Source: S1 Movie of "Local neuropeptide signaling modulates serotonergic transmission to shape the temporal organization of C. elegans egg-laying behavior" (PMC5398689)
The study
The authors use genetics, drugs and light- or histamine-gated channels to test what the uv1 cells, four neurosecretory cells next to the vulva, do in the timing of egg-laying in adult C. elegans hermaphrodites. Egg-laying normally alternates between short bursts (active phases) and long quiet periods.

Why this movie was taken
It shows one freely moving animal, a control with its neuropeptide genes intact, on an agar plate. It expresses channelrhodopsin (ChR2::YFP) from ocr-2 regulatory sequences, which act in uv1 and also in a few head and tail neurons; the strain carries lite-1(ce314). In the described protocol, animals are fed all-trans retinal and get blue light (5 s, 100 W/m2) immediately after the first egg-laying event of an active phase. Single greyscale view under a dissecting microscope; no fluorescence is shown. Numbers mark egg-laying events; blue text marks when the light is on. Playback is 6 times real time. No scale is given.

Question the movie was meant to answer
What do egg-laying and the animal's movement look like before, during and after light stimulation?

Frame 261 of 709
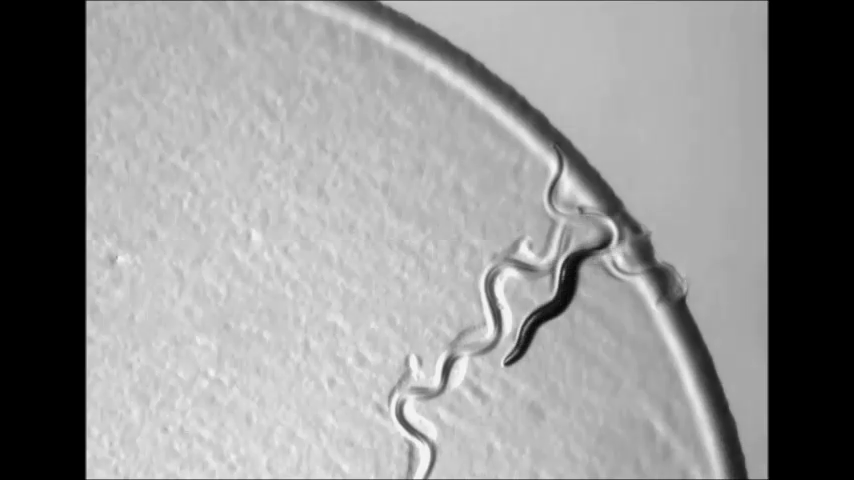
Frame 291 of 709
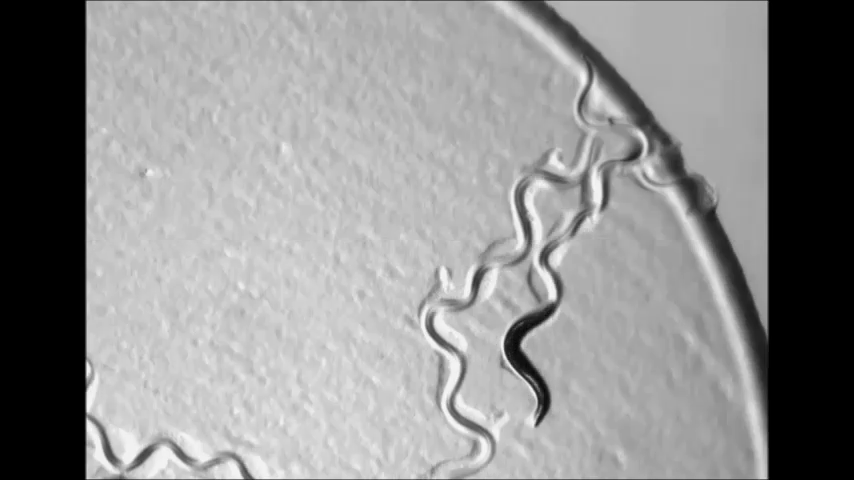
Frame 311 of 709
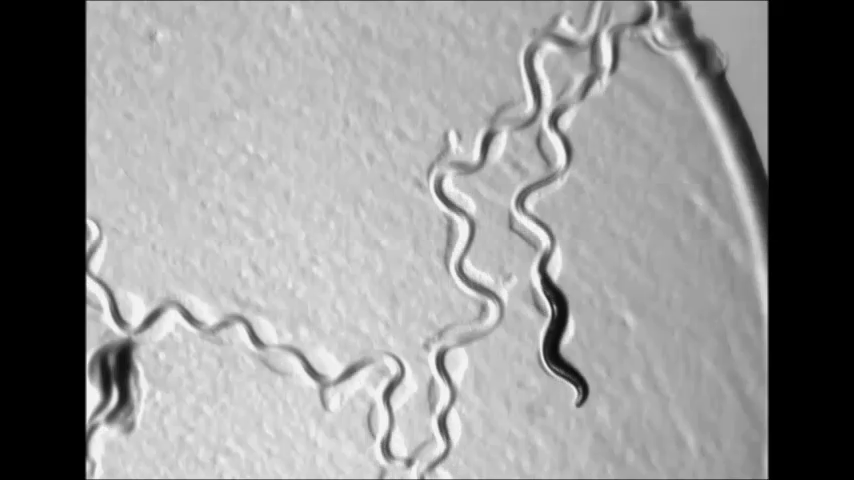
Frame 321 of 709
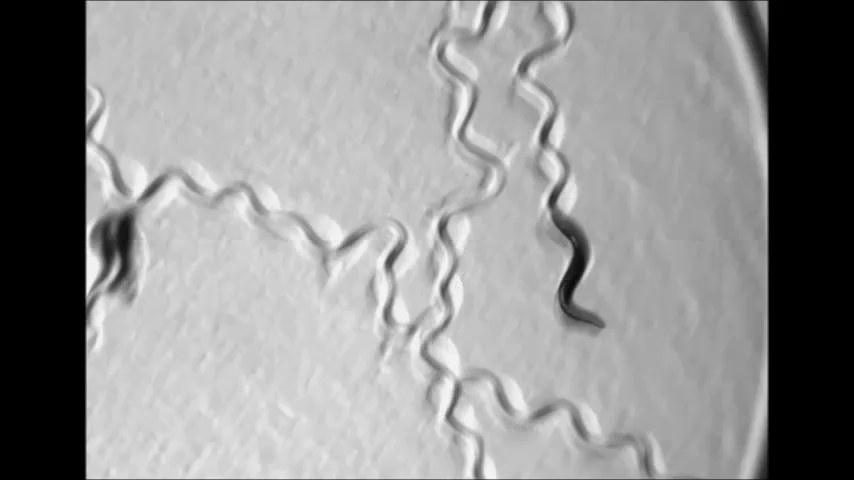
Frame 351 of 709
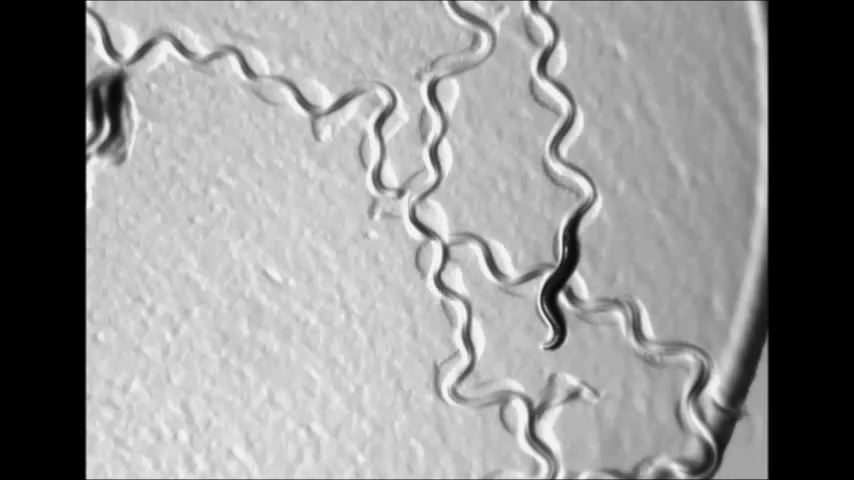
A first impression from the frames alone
One counted egg before the light, then no further egg despite normal locomotion. Frames: egg 1 is counted at 181 and the light label is on at 201 and 221. No second count or evident fresh egg appears through 701, about thirteen light-pulse lengths after light-off. The animal runs, slows, turns and briefly reverses in that time, so general motor failure does not explain the silence. Established: active phases usually contain several closely spaced eggs, and uv1 contains inhibitory tyramine and neuropeptides. Inference: uv1 output may have ended the active phase and outlasted the light. A burst that ended naturally after one egg, an indirect effect of escape through other ocr-2 cells, or a nearly empty uterus remain possible.

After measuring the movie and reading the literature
Light halts egg-laying after one egg
After a short blue-light pulse given just after its first egg, this one worm crawls on for about a minute or more without visibly laying another, which is what the paper made the movie to show and measured in groups of animals.

The cause of the silence cannot be tested in this movie: it is one worm, with no matched trial without retinal, no uv1-only channel and no view of eggs inside. What is seen is sound. One egg is numbered at frame 181 and stays on the plate. The light label runs from 197 until it is gone at 235. For the next 12.5 label lengths, roughly 62 to 95 s (inference), no further egg is seen.

I stitched the frames into a map of the plate and followed the groove after the light. A dark dot that looked like a missed egg was on the agar in frames 561-611, before the worm came. Inspection is imperfect: spots were visible near three of four numbered eggs in the mutant movie, and an automatic search was unusable.

The worm reverses at the wall during the light, then crawls at 50 pixels per ten frames against 28 before, and 35 later. The earlier mean includes a stop. This is an escape-like run, not motor failure.

The explanation is the paper's own, and it cites this movie for it. A second egg came within 20 s in 7 of 9 animals without retinal and 1 of 12 with it (p=0.002, counts rebuilt from the bars). That supports delay. The bolder claim, that the phase was ended, is weaker: lasting halts were 4 of 12 against 1 of 9 (p=0.34), and eggs per phase gave p=0.06. The paper prints p<0.0001 for both panels; I could not reproduce this from counts. In the plotted animals, 6 of 8 with retinal and 2 of 8 without had no second egg in 50 s, so a natural pause in this worm keeps about a one in five chance.

Peptide dependence is supported by the double mutant: 6 of 11 laid within 20 s against 1 of 12 controls (p=0.027), and the mutant in S2 speeds up yet lays eggs 2, 3 and 4. Inhibition may be only partly lost. Silencing ocr-2 cells gives the opposite effect. All these tools use ocr-2 sequences that also act in head neurons, so an indirect route stays open.

The no-retinal control the reader asked for is published. uv1-only stimulation was not found in the passages and figures read. The nearest other paper opened shows uv1 feedback through tyramine. The finding is real, already reported, and leaves nothing new.

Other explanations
1. Natural pause or one-egg burst: about 20%. For: 2 of 8 no-retinal animals have no second egg in 50 s and 1 of 8 none in 400 s; isolated single ticks occur in wild-type rasters. Against: 6 of 8 with retinal were silent for 50 s; fitted wild-type interval within clusters is 5.8 s.
2. Indirect suppression by escape or head ocr-2 neurons: about 10%. For: reversal and speed-up at the light; strong touch lowers egg-laying; the supposed uv1-specific tools use ocr-2 sequences that also act in head neurons. Against: S2 mutant speeds up (12.3 to 30.4 px per 10 frames) yet lays.
3. Unlabelled or hidden egg: about 4%. The only candidate is debris, but detection in S2 was 3 of 4.
4. Empty uterus: about 1%. Not resolvable here; wild type holds about 15.
5. Motor failure: rejected.

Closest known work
PMC5398689 (source, opened): same movie, experiment and conclusion, with group data and no-retinal control. Nothing is left as new.
PMC5142809 (opened at passages): uv1 calcium rises after egg release; tyramine via LGC-55 on HSN inhibits egg laying and is proposed to end the active state. Same feedback idea; the passages read show calcium recording and tyramine, not a light pulse to uv1.
PMC3878553 (opened at passages): strong touch suppresses egg-laying, ALA required. Different stimulus, hours scale; bears on the escape rival.
PMC8369342 (search only): tmc-1 in harsh-touch inhibition.
PMC2887794 (search only): model with about 20 s time constant within active phases.

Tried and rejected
Missed second egg: dot exposed at 661 was on the plate at 561-611. Automatic blob search: egg 1 only 21st of 60, dropped. Motor failure: rejected. Assigning the animal to the >300 s class: clip too short. Claim that the phase ended: not carried by counts, 4 of 12 v 1 of 9, p=0.34. The delay table on rounded percentages gives p of about 2e-22, on reconstructed counts 0.005; which the authors used is unknown. The double mutant did not differ detectably from -ATR (p=0.17), but 55% v 78% within 20 s leaves partial inhibition possible.

